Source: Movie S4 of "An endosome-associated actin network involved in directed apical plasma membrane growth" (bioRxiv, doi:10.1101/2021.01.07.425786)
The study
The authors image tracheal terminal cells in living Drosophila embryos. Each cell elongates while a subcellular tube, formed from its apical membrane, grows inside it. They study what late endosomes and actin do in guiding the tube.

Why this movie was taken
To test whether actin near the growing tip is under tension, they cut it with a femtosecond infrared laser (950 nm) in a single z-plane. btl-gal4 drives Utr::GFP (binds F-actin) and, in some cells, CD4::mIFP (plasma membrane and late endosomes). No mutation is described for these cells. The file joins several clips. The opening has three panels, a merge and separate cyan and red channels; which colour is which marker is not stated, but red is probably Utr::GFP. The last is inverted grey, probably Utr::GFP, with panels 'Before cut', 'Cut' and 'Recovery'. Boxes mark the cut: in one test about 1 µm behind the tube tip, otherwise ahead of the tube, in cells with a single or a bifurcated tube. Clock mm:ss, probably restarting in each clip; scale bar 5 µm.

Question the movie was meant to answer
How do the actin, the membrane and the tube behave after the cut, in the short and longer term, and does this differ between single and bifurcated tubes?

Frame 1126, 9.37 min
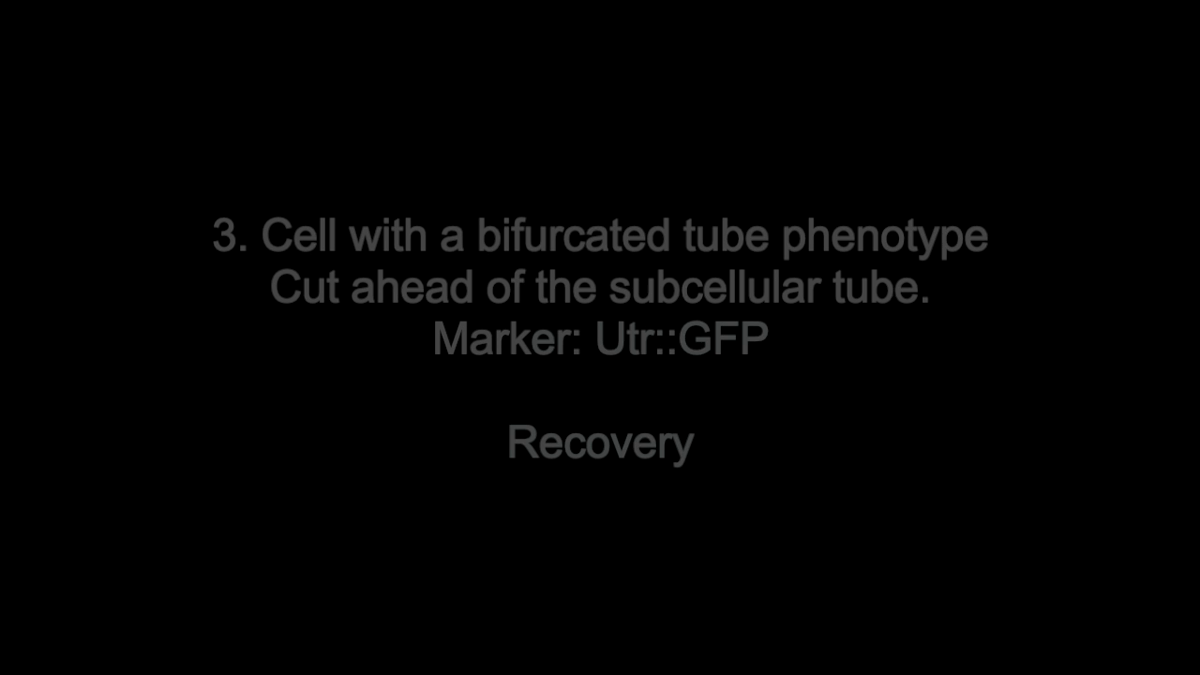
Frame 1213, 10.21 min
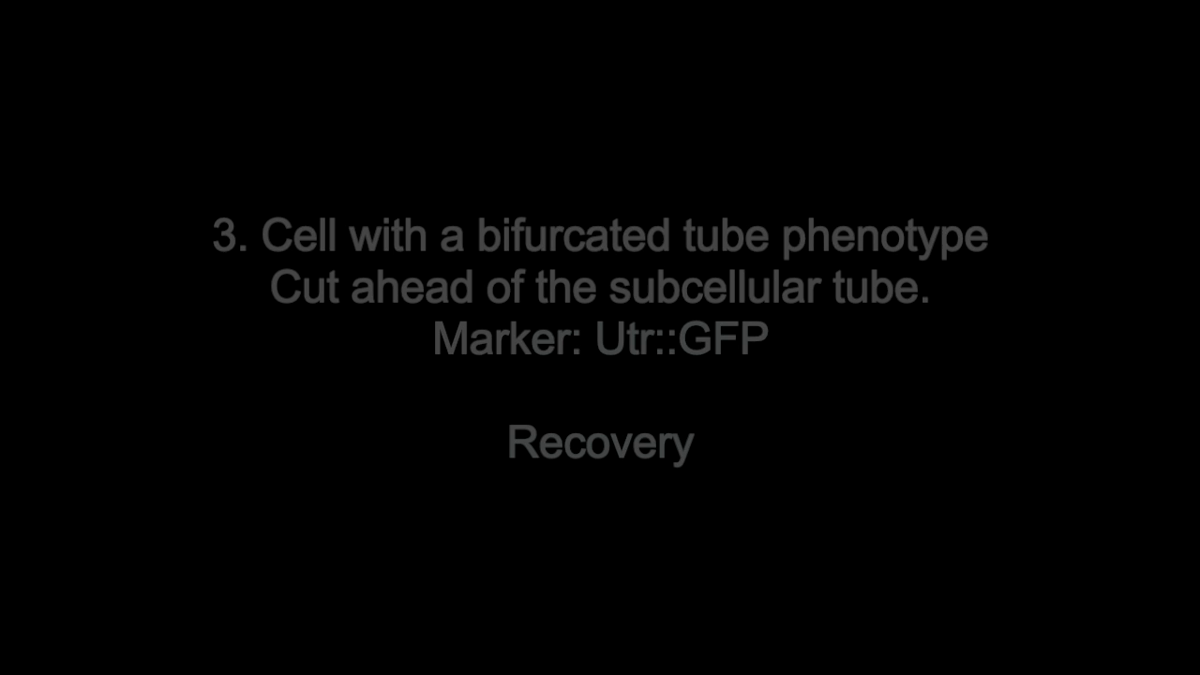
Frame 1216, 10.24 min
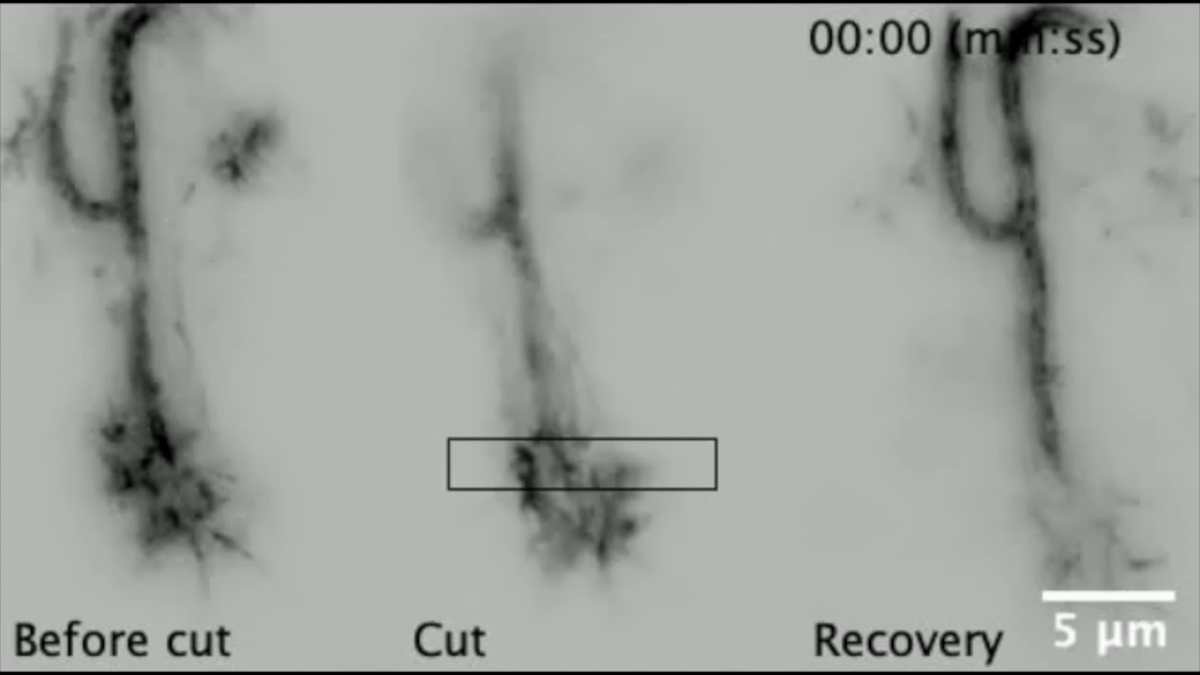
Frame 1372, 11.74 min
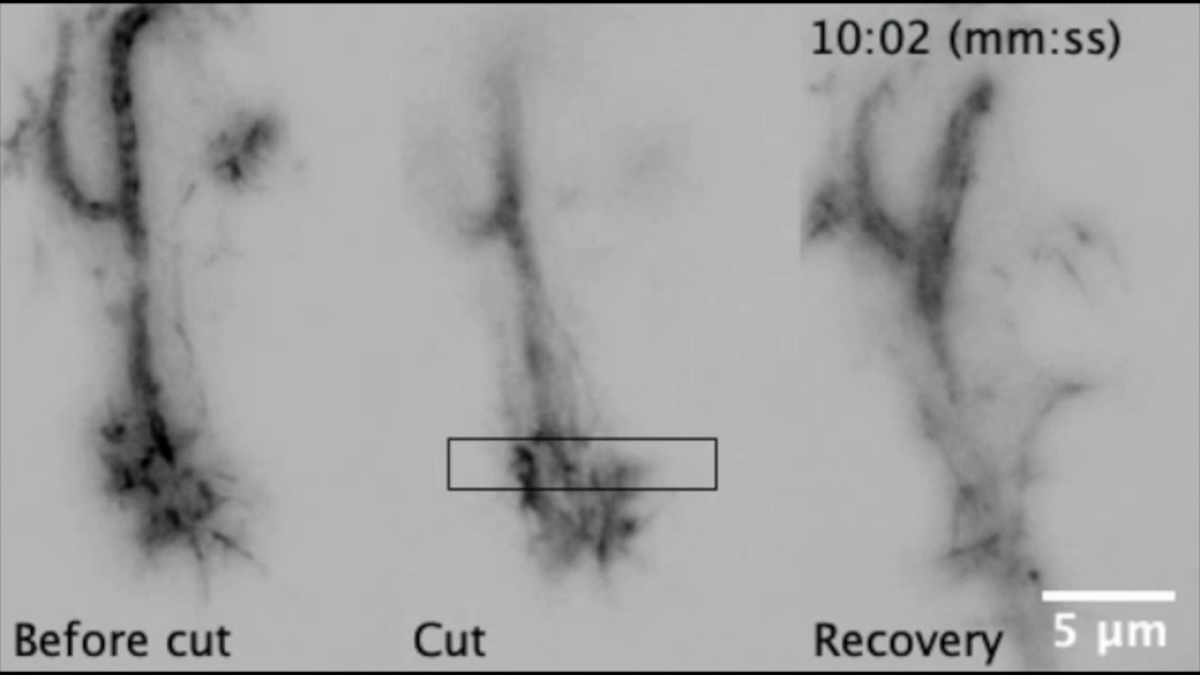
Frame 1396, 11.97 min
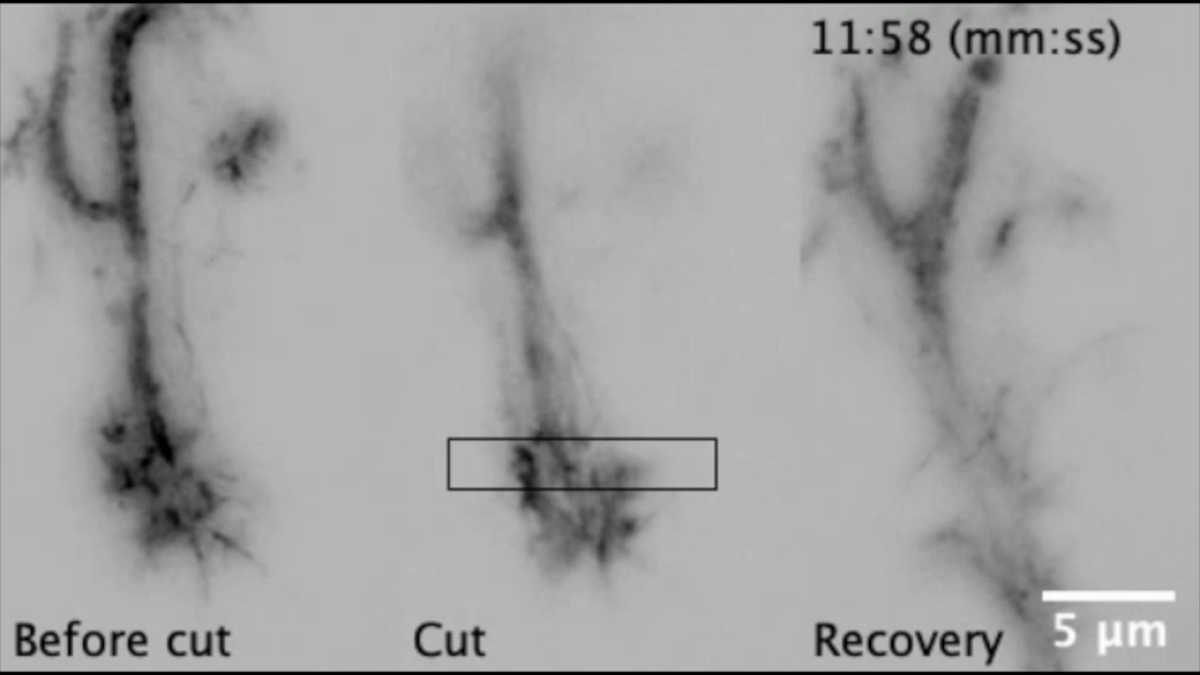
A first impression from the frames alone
Delayed collapse of both tube arms minutes after a cut with almost no immediate recoil. Frames: the forward branch stays about 8-9 µm beyond the fork for the first 4 min of recovery, draws in slowly, then its dense part drops to about 3-4 µm by 06:57 and has not regrown by 11:58. Meanwhile the cell front rebuilds F-actin and does not retract. Inference: this is too late and slow for elastic recoil, so it looks like a stability threshold, such as loss of anchorage, failed membrane supply or active contraction. Front actin may therefore matter more for stabilising or anchoring the tube than for pulling it. Single cell; coat loss and focus drift are real alternatives.

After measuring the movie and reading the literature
A forked cell tube shrinks minutes after cutting
In one fly airway cell, both arms of a forked internal tube shortened together about five minutes after a laser cut ahead of one arm; the authors already reported the later collapse of the cut arm (3 of 5 cells), and the matching loss in the uncut arm is clear in only 1 of the 2 forked cells shown.

Tracheal terminal cells make a tube from their own apical membrane. In this clip the tube is forked. Actin ahead of the forward arm is cut with a laser, and the cell is followed for 12 min with an F-actin marker. There is no membrane marker, z-stack, sham or uncut forked cell, so the cause cannot be tested here.

The delayed loss is there. Both arms stay near 8-9 µm for about 4 min, shortening at 0.2-0.4 µm/min. Between 5:00 and 6:30 they shorten at 2.4 µm/min, and both reach 3.2 µm at 7:20. Half of the loss is reached at 338 s in the uncut arm and 342 s in the cut arm. The visible parent tube shortens from 9.5 to about 7 µm and its hook straightens over the same period. By eye the cell front is not drawn in.

Three parts of the first reading need correcting. The returning arm extends again by all three brightness cut-offs between 7:20 and 8:53; afterwards the strictest disagrees, and the forward arm is undecided. Front actin falls until 5:47 and only then rises, to a peak at 8:06, so rebuilding follows the start of collapse. And immediate recoil is small but measurable, about 0.1 µm backward and 0.3 µm forward, with pre-cut drift of similar size.

The timing rules out elastic recoil. Coat loss alone is less likely than real shortening, because the coat widens as the arms shorten and the parent straightens. Against that, the summed actin signal around and above the fork falls during the fast phase, so some coat loss may contribute. Tilt would need about 70 degrees and is not excluded. Light damage remains a serious possible trigger.

The central result is in the paper: the forward tube recovers, then collapses minutes later in 3 of 5 forked cells, and a direct laser effect is excluded by the delay. The authors suggest failed cytoskeletal or microtubule support and competition between branches. Their figure of this cell shows only 0 and 10 min.

What seems unreported is that the uncut arm and the parent shorten with the cut arm, which fits competition poorly. But this is clear in only 1 of the 2 forked cells shown: in the other, the returning loop shrinks by only about 13%. Neither of the 2 single-tube cells shown collapses, and no other movie opened allows the test. The cheapest next step is to measure all three limbs in the five existing forked-cell z-stacks. If uncut arms keep their length in the others, competition survives.

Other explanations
1. Coat loss with the tube still full length, about 15%. For: no membrane marker here; the summed actin signal around and above the fork falls from 5:01 to 7:20; late forward arm faint and tapered; re-extension may be re-coating. Against: signal rises for the first 5 min, coat is wider while arms shorten, forward-side signal is roughly kept (56 to 55), parent straightens.
2. Tilt or focus drift foreshortening all limbs, about 15%. For: all limbs change together; the fork drifts about 3 µm sideways. Against: 9 to 3.2 µm needs about 70 degrees of tilt, yet by eye the fork-to-front distance hardly changes. Not excluded without z data.
3. Laser or imaging damage, about 30% as trigger; compatible with real shortening. For: the uncut arm and parent also react; no sham. Against: front actin returns, some arm signal re-extends, 2 of 2 single-tube cells shown do not collapse.
4. Elastic recoil, under 3%: recoil takes seconds; the fast phase starts at about 5 min at 0.04 µm/s.
5. Competition between branches (authors): fits poorly here, because the uncut arm shortens as much and at the same time; fits Fig. S4B better, where the returning loop is mostly kept.
6. Natural loss of a transient secondary branch: would not remove the forward arm; untested without uncut forked cells.

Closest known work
Nearest: the source preprint 10.1101/2021.01.07.425786 (opened in part): same cell, same delayed forward-arm collapse, same exclusion of a direct laser effect. Left as new: the uncut arm and parent shortening in step, and front actin rising only after collapse starts, in one cell.
PMC10366990 (opened, passages): recoil protocol in terminal cells; warns that excess laser power gives autofluorescence or permanent deformation; delayed collapse not found in the passages.
PMC7661041 (opened, passages): Shot links actin and microtubules in building and stabilising the lumen; loss gives absent or defective lumens, excess gives extra ones; no acute delayed retraction found there.
PMC8649640 (opened, passages): review of basal adhesion and the apical tube; no such event found in the passages.
PMC7429744 and PMC5774827 (abstracts only): background.

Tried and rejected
A gap-width measure gave no valid pre-cut value and nothing for the single-tube cell; replaced by patch matching with a known-shift control. A phase-correlation script failed. The returning-arm trace at 0:00 ran onto the parent and was discarded. The wash-RNAi cell of Movie S5 was rejected as an uncut forked control: no clear forward tube arm. The statement that the coat thickens before the collapse was dropped: width is flat until 5:01 and rises only during it. A plain claim of full re-extension was narrowed because the strictest cut-off does not support it after 8:53. Absolute intensity is unsafe because the display saturates from 0:46 to about 8:29. Searches for retraction or regression of terminal-cell tubes found no closer report.

